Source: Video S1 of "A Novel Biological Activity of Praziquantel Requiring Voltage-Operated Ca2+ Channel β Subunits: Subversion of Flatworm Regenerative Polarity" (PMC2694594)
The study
The authors cut the heads and tails off free-living planarian flatworms (Dugesia japonica, an asexual clonal strain), let the remaining trunk fragments regenerate with or without drugs, and score the body plan. They use this to look for molecules needed for the action of praziquantel (PZQ), the drug used against schistosomiasis.

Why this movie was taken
It shows live worms after regeneration from PZQ-treated fragments. The usual treatment was 70 µM for up to 48 h after cutting, then drug-free water, with scoring at least 7 days after cutting; the exact dose and age for this movie are not given. No RNAi is mentioned. Single colour view of several worms on a dark background, probably through the stereomicroscope used for scoring; no fluorescent marker. The paper uses the eyespots as a visible sign of head regeneration. The caption gives 120 frames at 40 ms per frame, but this file has 50 frames, so the true interval is uncertain. No scale bar or clock.

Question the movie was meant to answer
What body form do worms regenerated after PZQ exposure have, and do they move, and how?

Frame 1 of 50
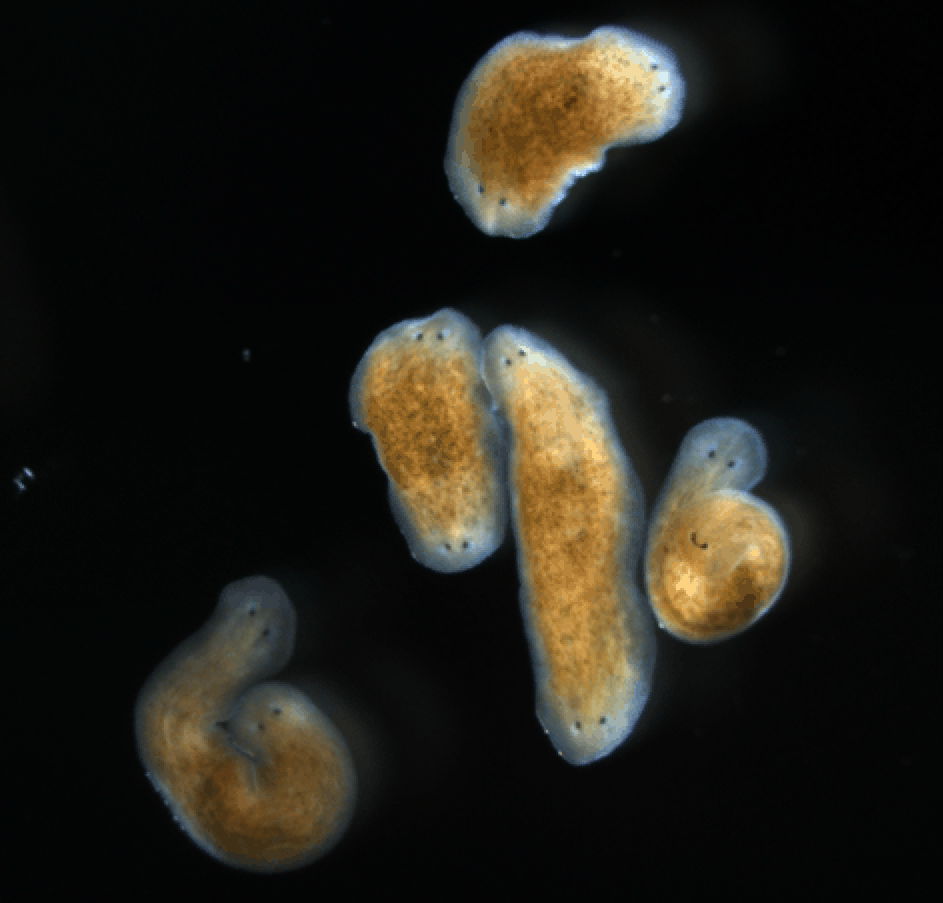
These trunk fragments have rebuilt a head where the tail should be. At least four of the five worms carry a pair of eyespots at each end, so they are bipolar, two-headed animals. The fifth is coiled, showing one clear head; the dark curved mark on its coil can't be identified, and its other end is hidden.

In planarians generally, stem cells called neoblasts feed a blastema at each wound, and polarity signals, notably Wnt/β-catenin, high at the tail end, decide whether it becomes head or tail. An undrugged trunk normally makes one of each. Here the posterior wound has evidently taken the anterior fate, which is the outcome PZQ exposure is being tested for; in other work PZQ is linked to voltage-gated calcium channels, but this frame cannot show the mechanism. The pale, poorly pigmented tips are probably mostly new tissue, and the brown middle the original trunk.

Paired eyespots suggest that patterning went well beyond wound closure, though brains are not visible. Planarians normally glide on ventral cilia and turn or shorten with body-wall muscle under nervous control. Three worms lie extended or gently bent and two are curled, so the next question is whether each head drives its own movement, perhaps in opposition. One still frame cannot tell.

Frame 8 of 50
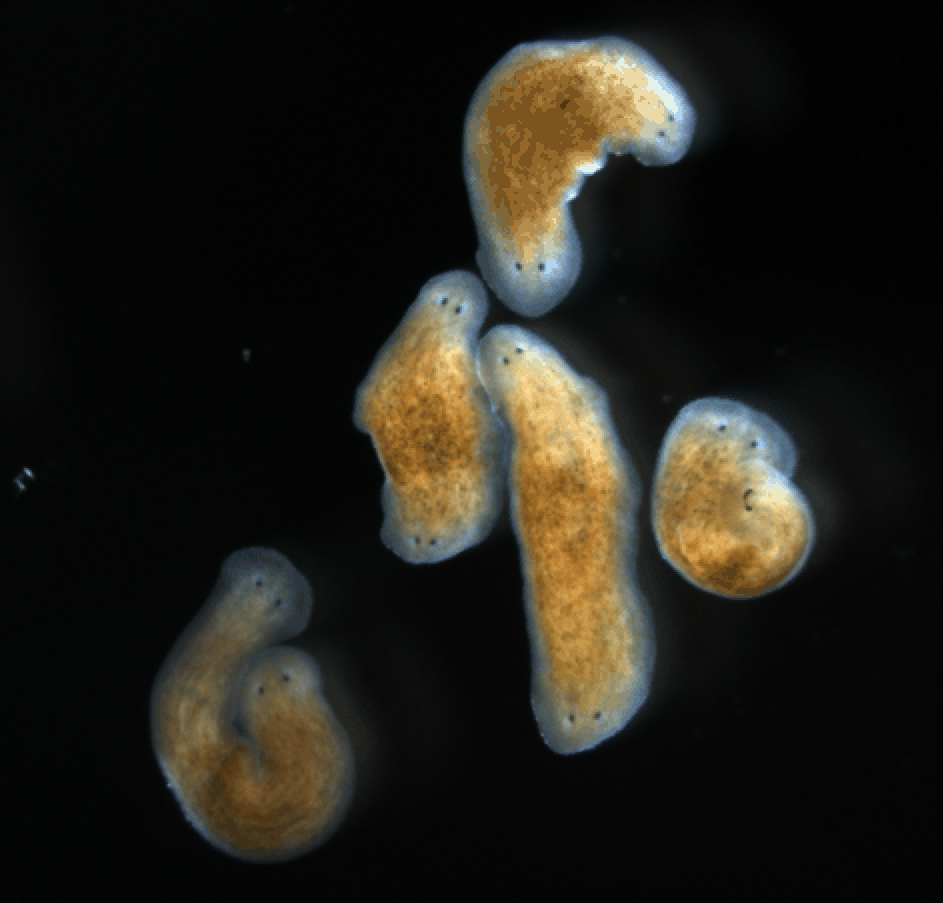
The heads move, and the two ends of one animal can do different things at the same time. In the uppermost worm, one head reaches steadily toward its neighbours behind a lengthening, narrowing neck, while the opposite head bends inward and the shared trunk shifts only a little. The shorter of the paired worms also stretches and narrows one head, with its other end following slightly. The long worm barely moves, drawing in a little at one end.

Narrowing with lengthening suggests circular muscle squeezing as longitudinal muscle relaxes, and bending suggests one-sided longitudinal contraction. Ventral cilia may help pull the reaching head forward, but they can't be seen. Each head probably has its own working neural control, though passive pulling through the shared body could couple the ends.

Both curled worms stay curled while their heads shift. In the coiled worm, the dark mark travels with the turning coil and now lies by a pale edge, so it belongs to the animal; it might be second-head eye pigment, but that is unproven.

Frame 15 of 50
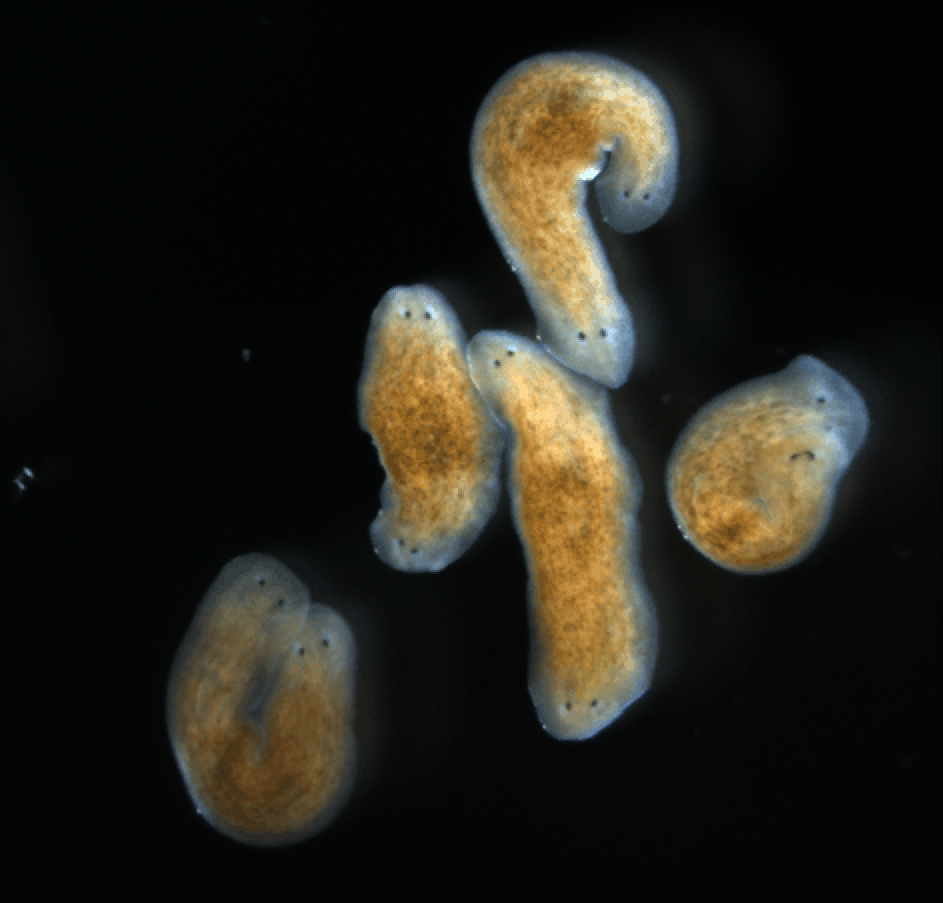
The two heads of each worm still move in opposed or unrelated ways, which probably keeps these animals turning and reshaping without carrying any of them clear of the group. The uppermost worm shows this best: one head keeps extending behind a narrow neck until it meets the long worm's shoulder, while the other curls inward into a hook. Both heads now point the same way, on either side of a bent trunk that hardly travels.

In the worm folded at the edge of the group, one head slides forward beside the other, which stays almost still, so its ends also act separately. Ventral cilia probably help this slide, with longitudinal muscle holding the bend.

The shorter paired worm turns its stretched head away soon after the uppermost worm's head passes against it (frames 8–9), but draws it back and broadens it only late in the interval (frames 13–15); contact as the trigger is unproven. Its opposite head meanwhile hooks outward, so the body starts to bend. The long worm shortens slightly.

The coiled worm swings its visible head outward, and its dark mark turns with the body. A second head is still not resolved.

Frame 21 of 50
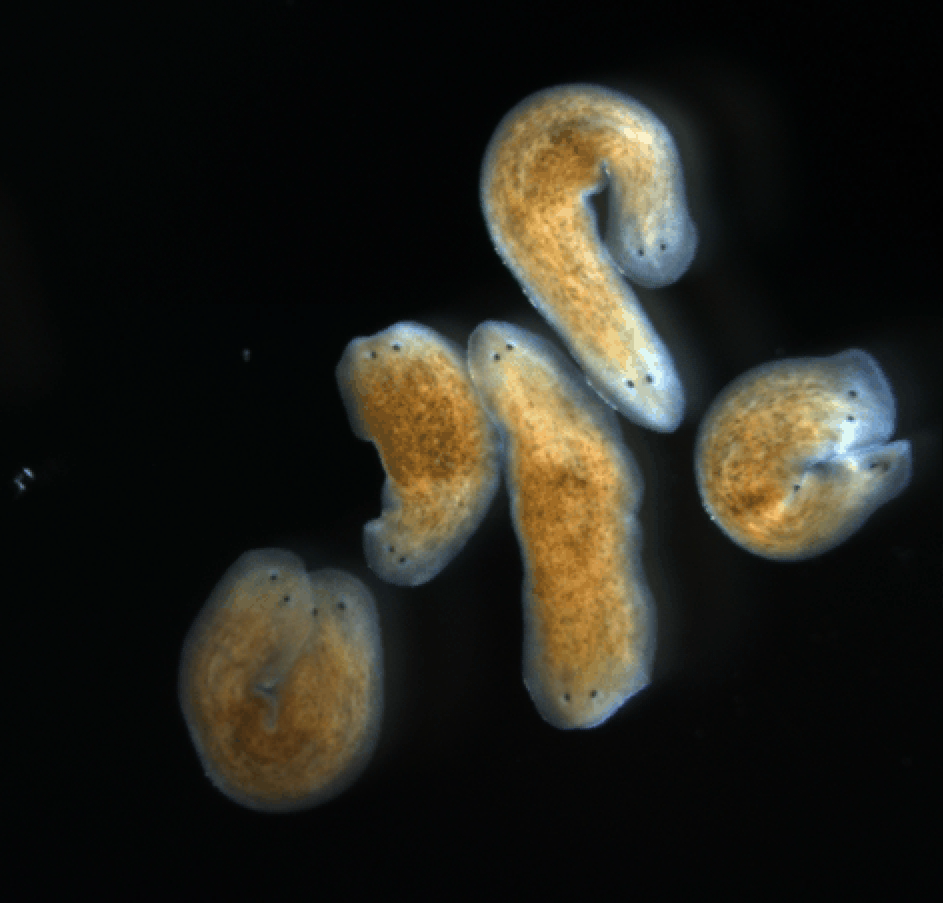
When an animal's two heads happen to face the same way, their drives appear to add instead of cancelling, so the trunk now follows. In the uppermost worm both heads advance side by side, the reaching one narrowing as it slides along the long worm's flank, and the back of the bend moves almost three times as far per frame as it did up to frame 15. In the folded worm one head draws level with the other and the rear of the fold moves up. Ventral cilia probably provide the pull while longitudinal muscle holds the bend.

The coiled worm's hidden end swings clear early in the interval (frames 16–20) as a separate pale tip carrying the dark curved mark, then begins to close against the other head. This strengthens the reading of a second head, making all five worms probably bipolar; the mark may be joined or misshapen eye pigment, or paired eyespots distorted by tilt.

The shorter paired worm curls into a C, consistent with longitudinal contraction along its inner flank. The long worm stays nearly still.

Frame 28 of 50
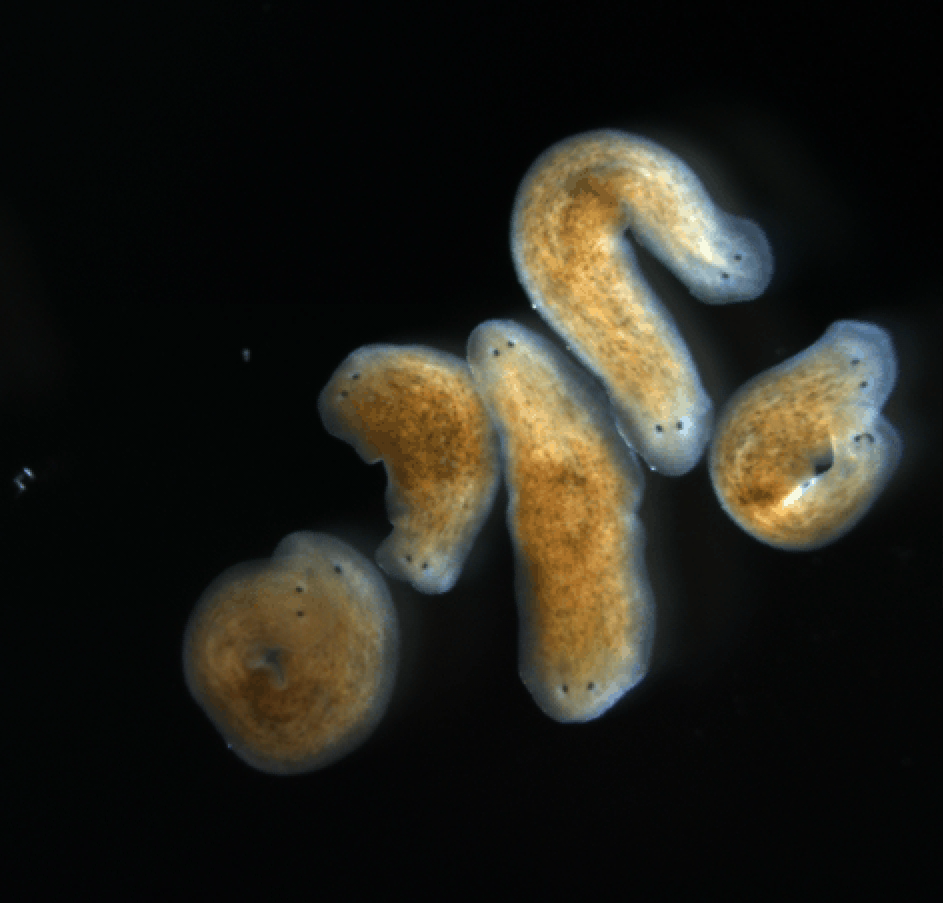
Contact now seems to break up the joint drive. In the uppermost worm both heads first keep advancing with the bent trunk following, but once the leading head reaches the coiled worm it blunts, broadens and turns into the gap beside the long worm. Its partner head swings outward behind a narrowing neck, so the two drives diverge again. The blunting fits longitudinal contraction in that head; touch is the likely trigger, though unproven.

The coiled worm's ends act in opposite ways: the tip with the dark mark folds back against the coil while the other head stretches outward. The mark now looks like two spots joined by an arc, favouring abnormal or merged eye pigment, though tilt could contribute.

The folded worm closes almost into a ring as one head slides across the other, hiding an eyespot. The shorter paired worm turns one head outward while its opposite head swings toward the long worm, which barely moves. None of the five leaves the group.

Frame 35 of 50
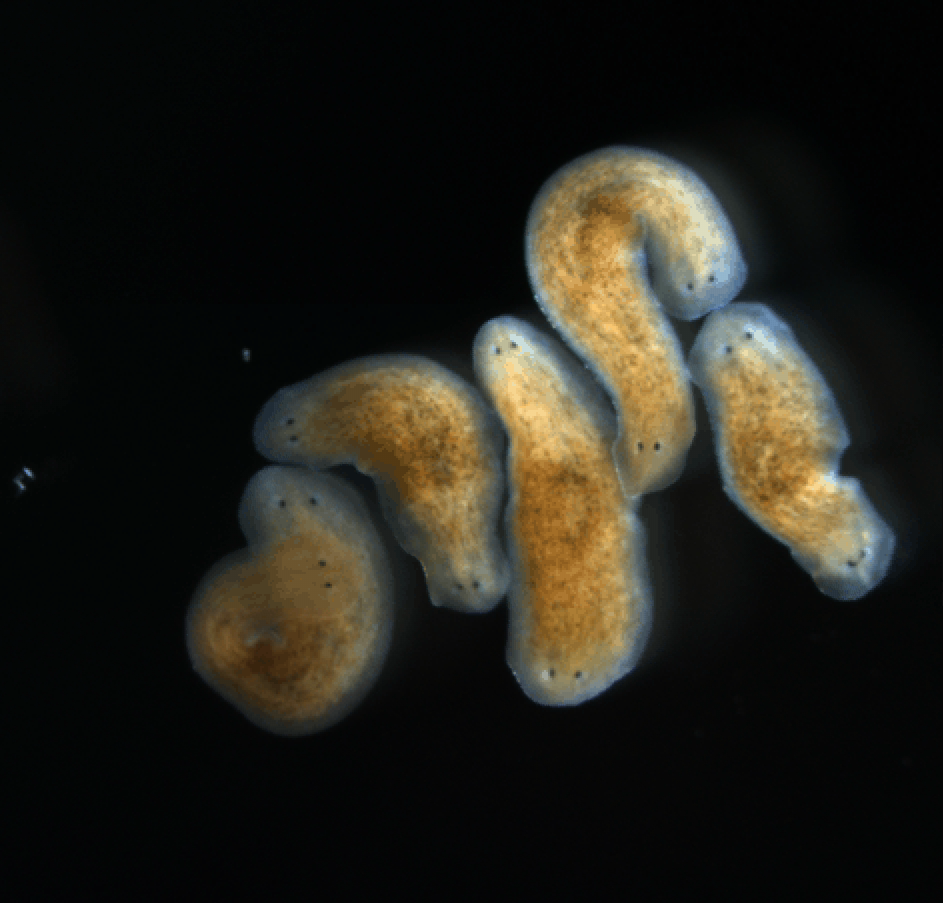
The coiled worm has opened out, settling the earlier doubt: it has a head at each end, so all five animals are bipolar. Its heads move apart, one advancing beside the uppermost worm while the other swings outward, and its end-to-end span grows by about a third, mostly in the first half of the interval. Relaxation of longitudinal muscle along the inner flank, with opposed ciliary pulls, probably does this; a crease remains where it was folded. The dark mark now looks more like two close-set spots, but a faint pigment bridge still joins them while the eyespots of a neighbouring worm show none, so merged or abnormal eye pigment remains likely.

The uppermost worm's outer head reverses and hooks inward after the uncoiling head arrives beside it, again suggesting a touch response. Its other head narrows to a point against the long worm.

The shorter paired worm lengthens as its heads reach opposite ways. The folded worm's ring loosens as one head pushes out, both eyespots visible again, and the whole animal shifts by about a fifth of its folded length toward the shorter paired worm. The long worm shortens only slightly. Most bipolar bodies thus stretch, fold and unfold in place, while the folded one makes steady headway.

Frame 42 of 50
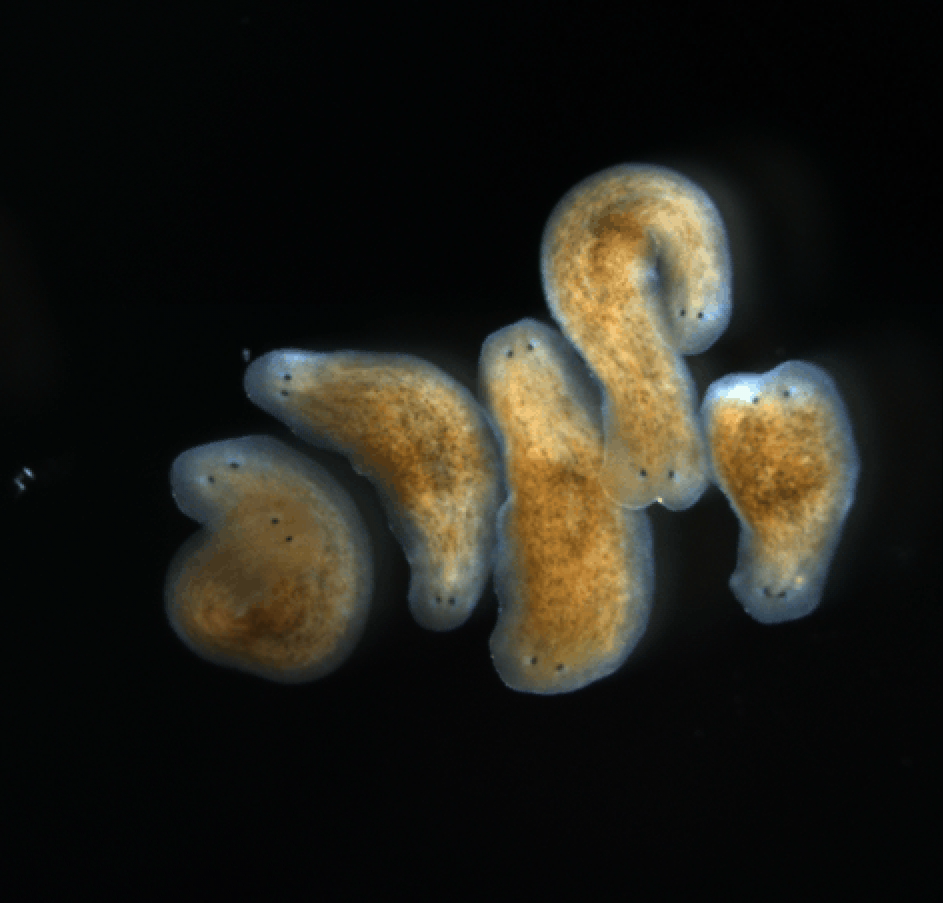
Whole bipolar bodies shorten or lengthen as their two heads change drive. The uncoiled worm's leading head meets the uppermost worm's hooked head, then draws back; its trunk shortens by nearly a fifth and broadens, its crease smooths out and its opposite head swings inward. This fits longitudinal contraction, perhaps a touch-evoked withdrawal that spreads along the trunk, although the order alone cannot prove touch as the cause.

The uppermost worm's inner head first stretches across the long worm's flank, then late in the interval pulls back into a broad, notched front. Its hooked partner changes far less, so local control persists.

The folded worm's outer head pushes on until its narrowed tip slides onto the shorter paired worm's head (frames 39–40), then turns away outward. In other work a mild mechanical stimulus to the head region makes D. japonica turn (PMC11879593), so a touch response is plausible. The rest of the folded animal keeps moving at the pace of the previous interval, again suggesting aligned drives.

The shorter paired worm lengthens and partly straightens as its narrowed heads pull apart. The long worm shortens slightly. The uncoiled worm's dark spots still look joined by an arc.

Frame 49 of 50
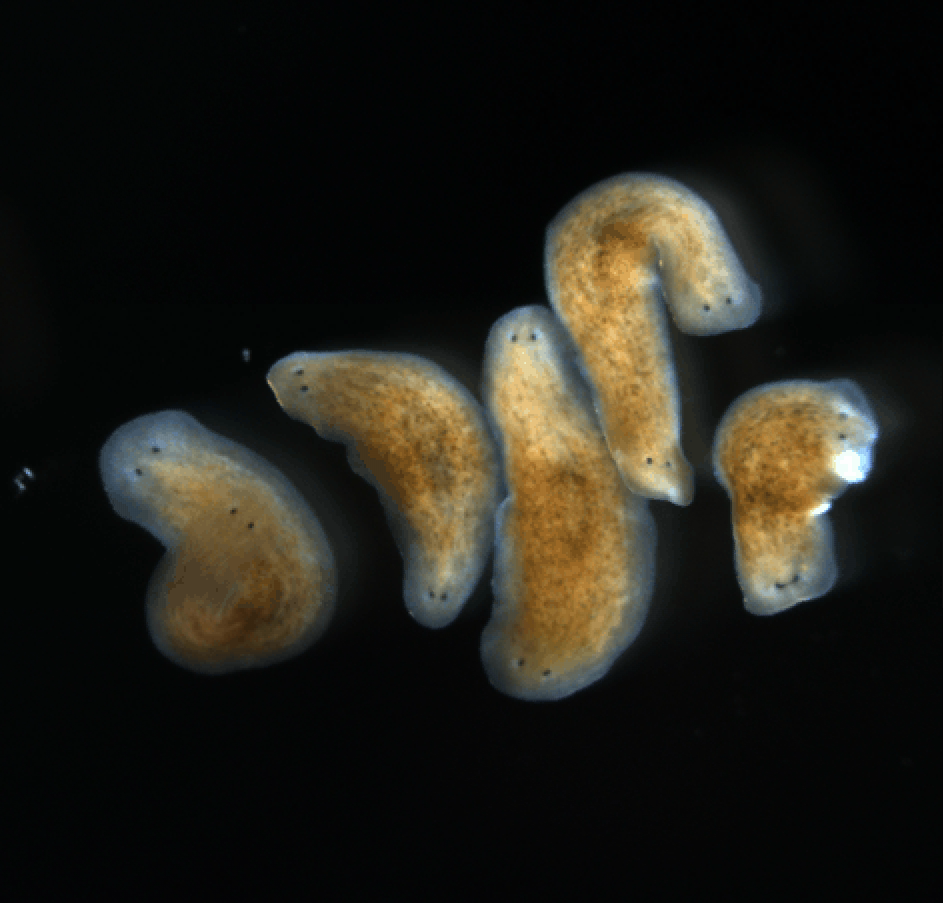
The folded worm keeps travelling, which fits both of its heads pulling the same way. Its outer head pushes away from the group, the other slides after it more slowly, and the trunk follows at about the pace of the two previous intervals. The gap between the two heads widens by about a third, so the outer end has extended, but the second head's eyespots still lie over the animal's own trunk and the fold is only partly opened. Ventral cilia probably pull while longitudinal muscle along the inner flank of the outer end relaxes.

The other animals mostly turn. The uncoiled worm's leading head swings sharply away from the uppermost worm midway through the interval, and its inner flank puckers, consistent with one-sided longitudinal contraction; its opposite head turns much less. The uppermost worm's outer head first presses across its own trunk, then unhooks outward. Its inner head loses its notch and twists into a narrow tip, briefly hiding an eyespot.

The shorter paired worm draws in one head, while the long worm lengthens slightly. The uncoiled worm's dark arc persists through the bend, favouring abnormal or merged eye pigment over tilt alone.

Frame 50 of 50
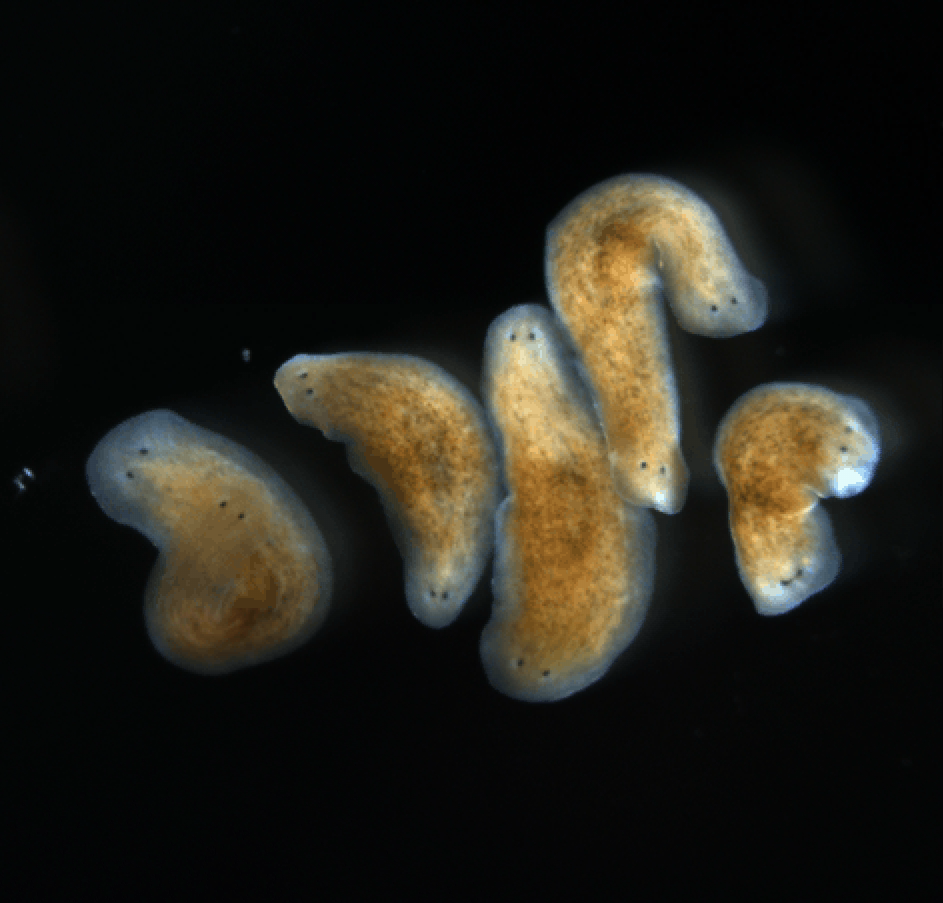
Over this single step the two-headed animals simply carry on with movements already under way. The folded worm's two heads and trunk keep shifting outward together, as expected if their drives, probably ciliary, remain aligned. The uppermost worm's outer head edges further from its trunk while its inner head untwists, showing both eyespots clearly again. The uncoiled worm tightens its bend, deepening the cleft on its inner flank, which fits continued longitudinal contraction there; its joined eye mark persists. The shorter paired worm draws one head in slightly, and the long worm hardly changes.

Across the movie, all five animals are bipolar, and both ends move, often differently within one body. That suggests each regenerated head has working local motor control, though shared nerve cords or passive pulling could couple them. Movement therefore survives this change of body plan, but the movie cannot show brain structure, how PZQ redirected posterior fate, or whether the movement matches that of untreated worms.

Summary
All five planarians regenerated with a head at both ends, so each posterior wound has taken head fate. This shows in frame 1 for four worms; the fifth worm's second tip swings clear at frames 16–20, and it uncoils by frame 35. Each head reaches, turns and withdraws, often independently of its partner. Lengthening with narrowing, and bending toward one side, fit opposed circular and longitudinal body-wall muscle; ventral cilia probably supply the gliding pull.

When the heads point apart, the trunk mostly stays put, as in the long worm. When they face the same way, the trunk follows. The uppermost worm travels in frames 15–28 and then almost stops; the folded worm travels throughout, fastest after frame 28. Each ends nearly half the long worm's starting length from where it began, while the two paired worms shift by less than a tenth of that length. Some heads blunt or turn away after meeting a neighbour (frames 23–28 and 31–42). At the nominal 40 ms per frame the movie lasts about 2 s, but if its 50 frames span the captioned 120 it lasts nearer 5 s, so I give no speeds.

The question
The worms are bipolar, with eyespots at both ends and no recognisable tail. They are alive and mobile: the heads extend, bend and retract, separately or together, and the trunk travels when the heads align.

The movie answers this clearly for body form (frames 1, 16–20 and 35) and for whether they move (frames 15–50). It answers how they move only partly: muscle-like shape changes are visible, but cilia, nerves and brains are not, and speed is unknown. For comparison, a one-headed worm in the same study's Video S4 (Cav-beta2 RNAi, mobility unimpaired) has a pointed tail without eyespots and glides head-first with little change in length. The knockdown worms of Video S3 (Cav-beta1 RNAi) stay curled and nearly immobile, whereas curled worms here open and travel, so their curling is not paralysis. Neither film is an untreated regenerate, so this movie alone cannot establish that PZQ caused the form, how often it does so, or whether movement is normal. Other work does report viable two-headed D. japonica after PZQ (PMC3930560).

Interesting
1. One head of the coiled worm carries a dark arc joining its eyespots. A pigment bridge is detectable from frames 1 to 49, though faint in some (32, 37–42), while the normal eye pairs measured in the folded worm show essentially none. This could be a midline patterning defect in an ectopic or original-polarity head; in D. japonica, loss of the midline signal slit gives a single eye in the new head (PMC9913719). Fairly sure the pigment is joined, unsure why. Test: flatten and re-image the head, then stain photoreceptors with an arrestin antibody and label slit.

2. Travel seems to depend on the angle between the heads: the two worms folded with heads side by side travel furthest, while the straight long worm and the shorter worm, whose heads pull apart, stay near their places. The heads may be separate motors coupled mainly by the trunk; other authors report that double-headed planarians with two pharynges behave as two independent individuals (PMC5743782). Moderately sure, from few animals. Test: track many worms, then remove one head or cut the nerve cords mid-body.

3. Heads turn or withdraw after contact, and in the uncoiled worm the whole trunk shortens (frames 35–42). In one-headed D. japonica a mild local stimulus makes the head turn and the tail contract (PMC11879593), so a bipolar worm might turn at both ends, and touch signals may cross between head territories. Low confidence, since spontaneous reversals also occur. Test: touch one head of isolated worms and time the response of the other, with and without intact cords.

